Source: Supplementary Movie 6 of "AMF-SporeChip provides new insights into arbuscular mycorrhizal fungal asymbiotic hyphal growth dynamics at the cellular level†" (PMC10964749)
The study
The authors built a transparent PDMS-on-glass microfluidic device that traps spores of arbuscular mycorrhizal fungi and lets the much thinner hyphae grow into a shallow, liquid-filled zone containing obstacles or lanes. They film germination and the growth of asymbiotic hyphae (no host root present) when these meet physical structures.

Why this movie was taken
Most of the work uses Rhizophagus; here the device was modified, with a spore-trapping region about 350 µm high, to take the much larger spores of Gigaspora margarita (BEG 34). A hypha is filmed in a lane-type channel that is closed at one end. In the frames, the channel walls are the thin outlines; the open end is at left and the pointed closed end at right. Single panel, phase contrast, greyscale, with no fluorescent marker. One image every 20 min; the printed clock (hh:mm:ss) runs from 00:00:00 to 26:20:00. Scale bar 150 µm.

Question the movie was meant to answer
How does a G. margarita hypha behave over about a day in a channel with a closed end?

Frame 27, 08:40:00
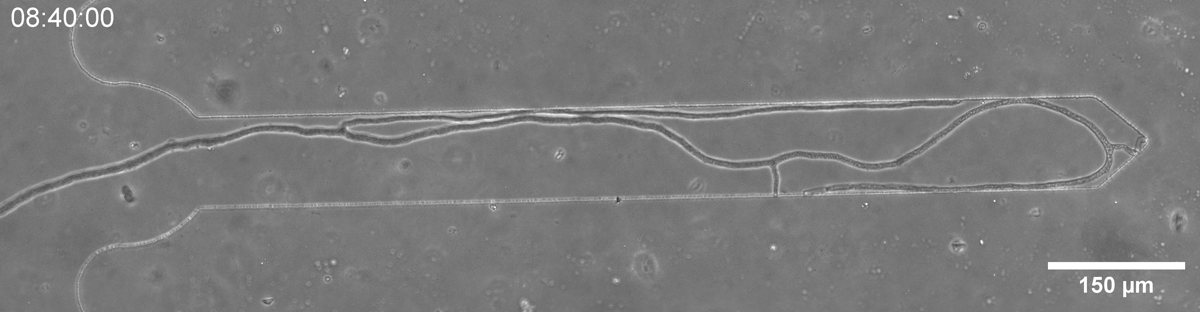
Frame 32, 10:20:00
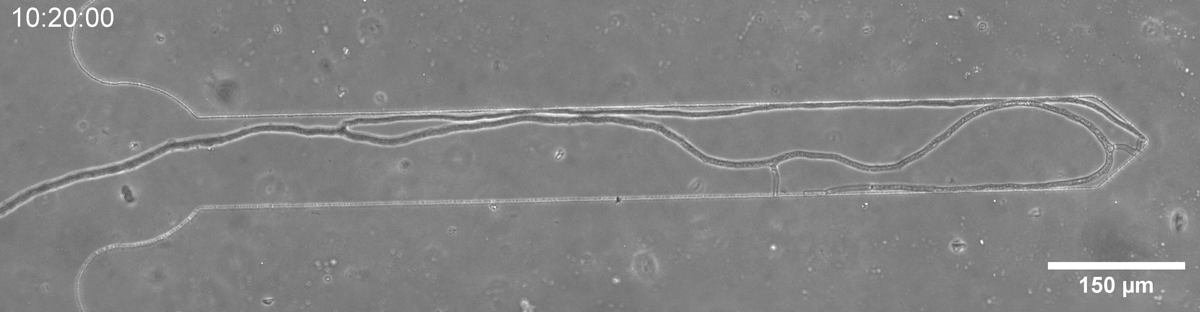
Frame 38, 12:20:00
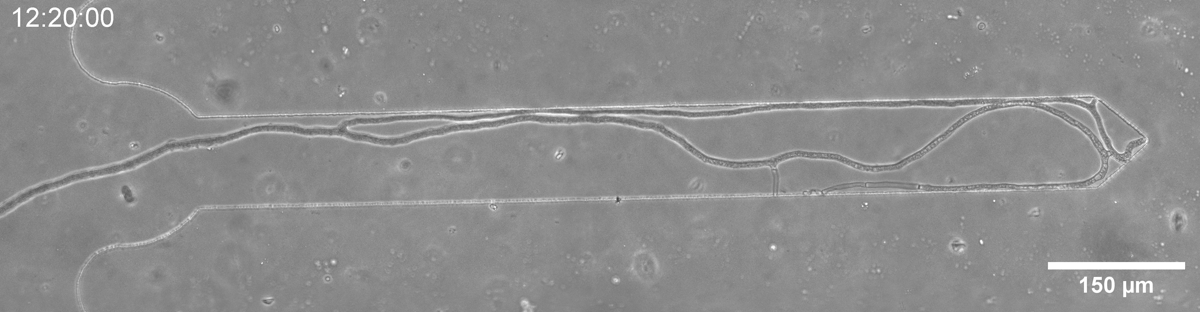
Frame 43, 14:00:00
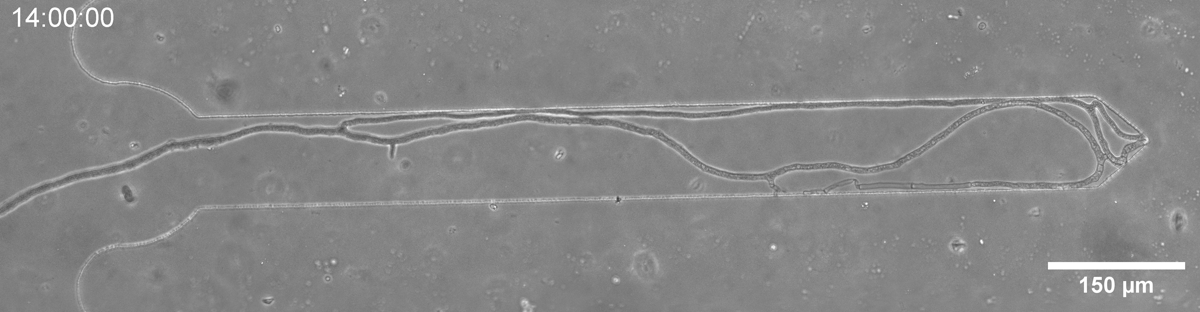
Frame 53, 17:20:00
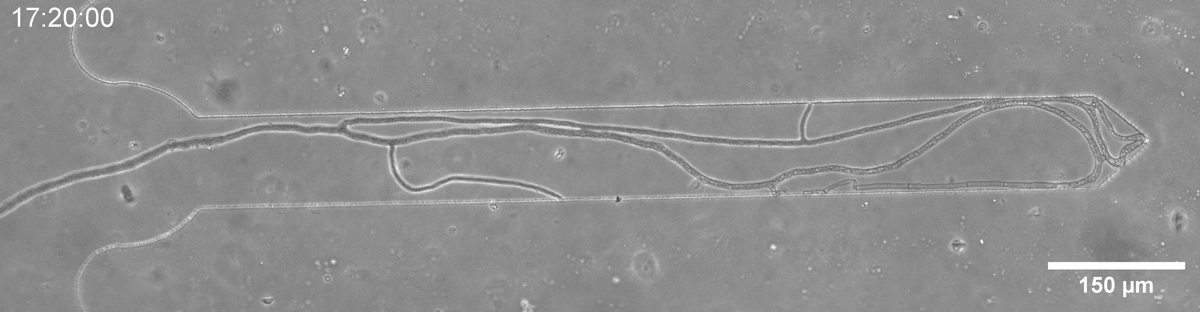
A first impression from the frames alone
Stepwise retraction recurs about every two hours, and two hyphae that began out of step end up retreating together. The retreats dated in the notes fall near 08:20, 10:20, 12:00, 13:40, 15:20, 17:20, 19:40, 21:20-22:00, 24:00 and 26:00 along the old leader and parent. The steps are separated by about 1.5-2.5 h and each is followed by a cross-wall. The entrance-branch side cleared near 18:40, 20:40, 22:20, 24:00 and 26:00. It therefore starts roughly an hour away from the leader's steps and coincides with them only at the last two. Septate retraction is known in AM fungi. A regular interval that becomes shared between two arms of one trunk is not explained by the background. I infer either a shared pressure or supply cycle, or a fixed local time for septum formation that lines up by chance. Step dates carry a 20-40 min error, and only two joint events exist.

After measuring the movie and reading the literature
Fungal thread empties in regular two-hour steps
In one film, a trapped fungal thread withdrew its contents section by section in ten steps about two hours apart, and a branch stepped at a similar pace; two of the branch's five steps fell in the same picture as the thread's, which chance would readily give.

Two things cannot be tested here: what sets the rhythm, and whether another Gigaspora hypha shows it. In the one other retraction I could follow, in Rhizophagus film s012, the front crept unevenly without a two-hour step. The claim is therefore about one organism in one film.

Within it, the observation holds. Once its tip stopped at the lower wall, the leader emptied backwards in ten steps, at frames 26, 31, 36, 42, 47, 53, 59-60, 66, 73 and 79. Granular cytoplasm stayed behind a fixed boundary for several frames, then left the next compartment within one or two frames, and a cross-wall was seen at the new front each time. The nine intervals are 100-140 min, mean 118, CV 0.13. This is more regular than random placement, and than random waits after an 80-min dead time (p=0.004, a post-hoc null on one train). A motility measure agreed for about half of the leader's steps but missed or misdated others where hyphae moved, so those rest on the images. Stage shifts fall on two of ten steps; the permanent septa show that these steps are real.

The entrance branch cleared at 56-57, 62-63, 68, 73 and 79, 100-120 min apart. Its offsets from the leader run 60, 60, 40, 0, 0 min, so two of five steps coincide, as the first reader said.

Coordination is not established. Uncoupled trains with these intervals match exactly at least twice in 20% of draws, and on both last steps in 7%. Across eleven other events, phase relative to the leader is spread (p about 0.8, with some hand-set dates). A twig on the branch cleared at 60, midway between its own arm's steps. On the other side, that twig matches the leader, and the leader, its apex twig and its side twig all clear at 31-32; short-range coupling was not tested. I favour a local cycle of retreat, walling-off and rest with alignment by drift. A length rule is weaker (length CV 0.23, six compartments) but not excluded.

The nearest paper is the source itself. Its Fig. 4 shows septa in this film without timings, and Fig. 7 plots uneven steps in Rhizophagus. Ustilago makes evenly spaced retraction septa. What is left as new is the regular timing in one Gigaspora hypha. Replicate hyphae imaged every minute, with one arm cut from the trunk, would decide the rest.

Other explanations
(a) Shared pressure or supply cycle through the trunk (about 20%). For: 2 of 5 branch steps exact; near-coincidences at 25-26, 31-32 and 60. Against: 3 of 5 branch steps are 40-60 min off; phases not clustered; the two exact matches come at the end of the film, within chance (7-20%). Needs cutting an arm; not possible here.
(b) External rhythm such as incubator, focus or stage (about 5%). For: a 27 C incubator was used, no temperature log; stage shifts touch 2 of 10 steps. Against: the arms are out of phase for three steps in one environment; 7 of 10 steps have no shift at or next to them.
(c) Length rule rather than timer (about 10%): a similar length withdrawn at constant supply. For: mean about 45 um. Against: lengths vary more (CV 0.23, n=6) than times (CV 0.13, n=9), a difference not itself tested.
(d) Continuous retreat made to look stepped by sampling: rejected, because pauses of several frames are resolved.

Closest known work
Nearest, opened: PMC10964749: stepwise septate retraction with kymographs, and the septa of this very film. Left as new: only the step timing in this one Gigaspora hypha.
Opened in passages: PMC3098242: Ustilago maydis inserts regularly spaced retraction septa behind an advancing tip cell; regular in space and growth-coupled; how regularity is set is left open.
Not opened, abstracts only: PMC11189396 (Neurospora hyphal clocks, gene expression over hours to days); PMC10522335 (oscillating signals before hyphal fusion); PMC7989550 (hyphal healing in Gigaspora).
Older AM germ-tube retraction papers known from memory were not found and not tested, so prior reports of timing cannot be ruled out.

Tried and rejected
Clearing map and motility traces: useful on the straight run, confounded where hyphae moved (frames 24-26, 38-42, 50, 67) or overlap; several steps were missed or dated 1-2 frames off. Automatic front detection on s012 failed because the threshold lay below background, and its clearing map ran out of memory, so that film was read by eye. Arm coupling: simulated uncoupled trains and phase clustering did not beat chance. My first statement that stage shifts never coincide with steps was wrong: two returns fall on steps 47 and 53. Repeated frames and sampling aliasing rejected.

